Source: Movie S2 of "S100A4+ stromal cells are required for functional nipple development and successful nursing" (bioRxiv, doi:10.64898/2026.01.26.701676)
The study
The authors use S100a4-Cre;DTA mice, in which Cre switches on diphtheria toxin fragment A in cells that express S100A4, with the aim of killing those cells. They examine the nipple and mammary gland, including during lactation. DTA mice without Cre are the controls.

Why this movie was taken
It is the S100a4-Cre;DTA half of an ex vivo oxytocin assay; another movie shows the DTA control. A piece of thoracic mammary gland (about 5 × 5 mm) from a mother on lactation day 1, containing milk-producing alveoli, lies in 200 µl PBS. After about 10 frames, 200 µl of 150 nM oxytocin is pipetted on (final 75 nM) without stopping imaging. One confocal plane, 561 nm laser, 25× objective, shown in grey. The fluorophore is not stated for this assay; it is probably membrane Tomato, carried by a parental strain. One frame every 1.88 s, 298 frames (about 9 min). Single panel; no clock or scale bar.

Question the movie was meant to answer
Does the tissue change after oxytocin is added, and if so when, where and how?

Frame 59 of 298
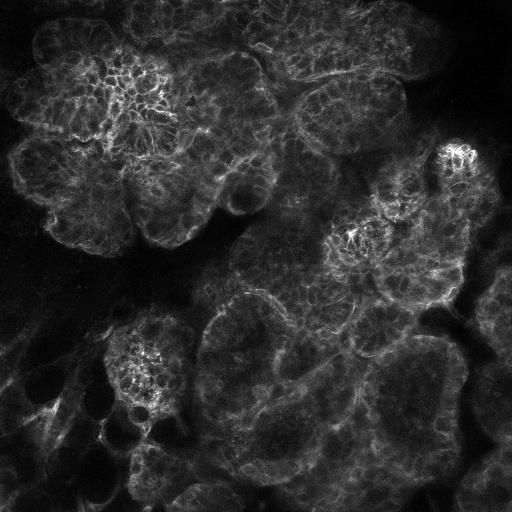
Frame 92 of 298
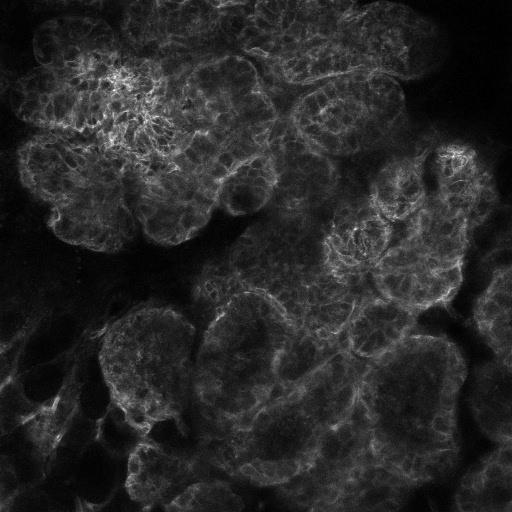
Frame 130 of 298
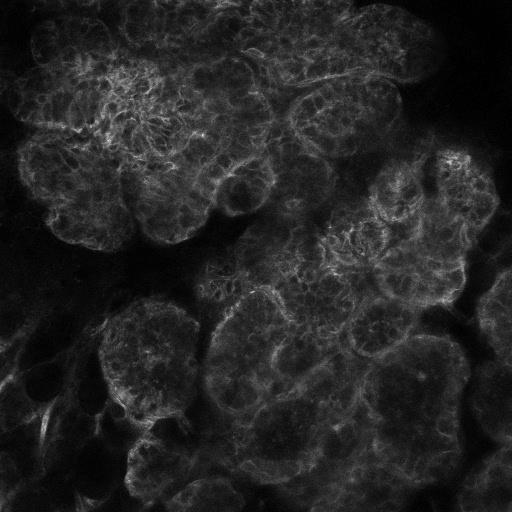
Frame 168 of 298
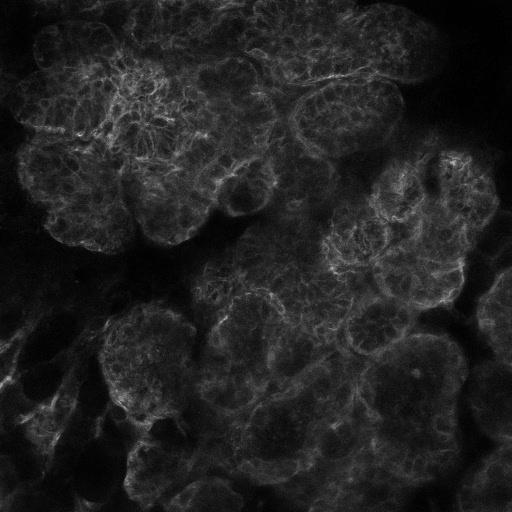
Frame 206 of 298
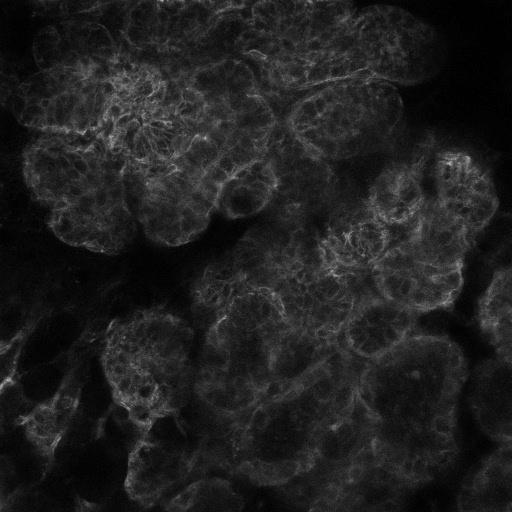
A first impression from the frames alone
Neighbouring alveoli keep separate, persistent contraction rhythms in one shared oxytocin bath. Seen: the upper-left outer alveoli jump inward about every 30 s, the small alveolus on the same lobule squeezes mostly every 60-70 s, the right inner alveolus about every 20-40 s, and the adipocyte-side alveolus near frames 41, 136, 188 and 276. All continue to the end without obvious loss. Known: oxytocin evokes repeated calcium rises in mammary myoepithelial cells. Inference: each basket or small group of baskets has its own oscillator, so ejection is not one tissue-wide squeeze, and S100a4-Cre;DTA tissue keeps this behaviour. Caution: a single plane can miss weak events, and the companion control also contracts repeatedly.

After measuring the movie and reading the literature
Milk-gland units squeeze at different times
In one piece of lactating mouse mammary gland given oxytocin, four groups of milk sacs went on squeezing for about nine minutes at clearly different rates, from about every 17 seconds to every minute and a half or longer, and no shared timing between the groups could be detected.

The missing tests come first. There is no calcium signal, volume, dose series or coupling block; the Figure S3 image could not be opened; and separateness was not tested in the control movie. What follows is about timing in one tissue piece.

In a nursing gland, oxytocin makes myoepithelial cells, the contractile basket around each milk sac, squeeze milk towards the ducts. Here the tissue lies nearly still, apart from a brief whole-field movement near frame 7, until frame 28. Local contractions then recur to the end.

The events the first reader listed are real. The upper-left outer alveoli contract 18 times, about every 29 s. The small edge alveolus contracts six times, five intervals of 64–149 s. The right lobule's tip contracts 29 times, about every 17 s, and its inner alveolus 16 times. The alveolus beside the adipocytes has four large contractions (frames 40, 136, 187, 275), each shrinking its outline by 9–12 %. Frequency persists, but contraction rate at the peak falls.

In 13 of 13 pairs drawn from different units, timing is no more related than in time-shifted data, whereas both same-unit pairs are strongly related. Weak coupling would be missed. Two results limit the claim. Periodicity is weak in every unit, so 'rhythm' and especially 'oscillator' go beyond the data. Some regions outside the main units do share timing: mid-veil and stroma correlate at 0.53, and a stroma/mid-veil to big-lumen order occurs twice.

The unit is not each alveolus. All 16 inner contractions accompany a tip contraction; the tip fires 13 more times alone. This could be a leader with a partial follower, but 10 of those 13 are small tip contractions, and passive pulling also fits. Nor is the unit simply the lobule, because the edge alveolus is unrelated to the lobule it sits on.

In the control movie 10 of 14 regions contract repeatedly, some at the same frames as others. Repeated contraction is therefore not special to S100A4-cell loss. The control's first eight frames look like late frames placed first.

The paper scores only whether alveoli contract. Periodic contraction is known from the same group's organoids (PMC7098375), and calcium-coupled contraction in lactating tissue from work described in a review (PMC7138012). What remains is a timing measurement in one piece of tissue. Volume calcium imaging with gap-junction block and several oxytocin doses would separate coupling, dose and pulling.

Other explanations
1. One common rhythm with differences made by the plane: about 5 %. Missed events should still leave coincident ones; 13 of 13 pairs are at chance. Volume imaging not available.
2. Weak coupling below detection, or a shared wave in part of the field: about 25 %. For: mid-veil/stroma r = 0.53 and the twice-repeated stroma/mid-veil to big-lumen order. Against: not seen among the four main units.
3. Passive pulling mistaken for contraction: true for some regions (the region below the upper-left lobule and the middle-top alveolus expand when the edge alveolus squeezes). For inner following tip: about 35 %.
4. Uneven oxytocin arrival or local dose: about 30 % as contributor; could explain the onsets (28, 39, 40, 70) and perhaps the rates. Not testable here.
5. Drift, focus, bleaching, splicing in Movie S2: under 3 %.
6. Loss of S100A4 cells: not supported; the control also contracts repeatedly.

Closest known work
Nearest opened: PMC7098375, same group's organoids: lactating organoids contract periodically, about once per 10 s, stated to be like oxytocin-treated lactating tissue. Same: periodic contraction. Differs: no comparison between neighbours in one tissue.
PMC7138012 (review, opened), on Stevenson et al. 2019 (bioRxiv 10.1101/657510, not readable): oxytocin-evoked myoepithelial calcium oscillations coupled to contraction, ex vivo, alveoli and ducts. Same tissue and stimulus; the review says nothing on synchrony between units, and the paper itself may.
PMC7729293 (opened) and PMC6028591 (opened): no rhythm between neighbours in the passages read.
Left as new: the event lists and the cross-unit correlation for one tissue piece.

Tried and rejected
Automatic block clustering with a noise-based threshold missed the fast units; replaced by a pre-response baseline. A common event near frames 183–190, when many regions move: coincidences among main units no more than chance. A genotype difference: one movie each, few control events, spliced start. A first area mask drifted with bleaching; redone. A pixel-change check found the inner region also jumps at mid-veil events (120, 187, 207, 228, 249), so it is partly moved by neighbours. All ten searches used.

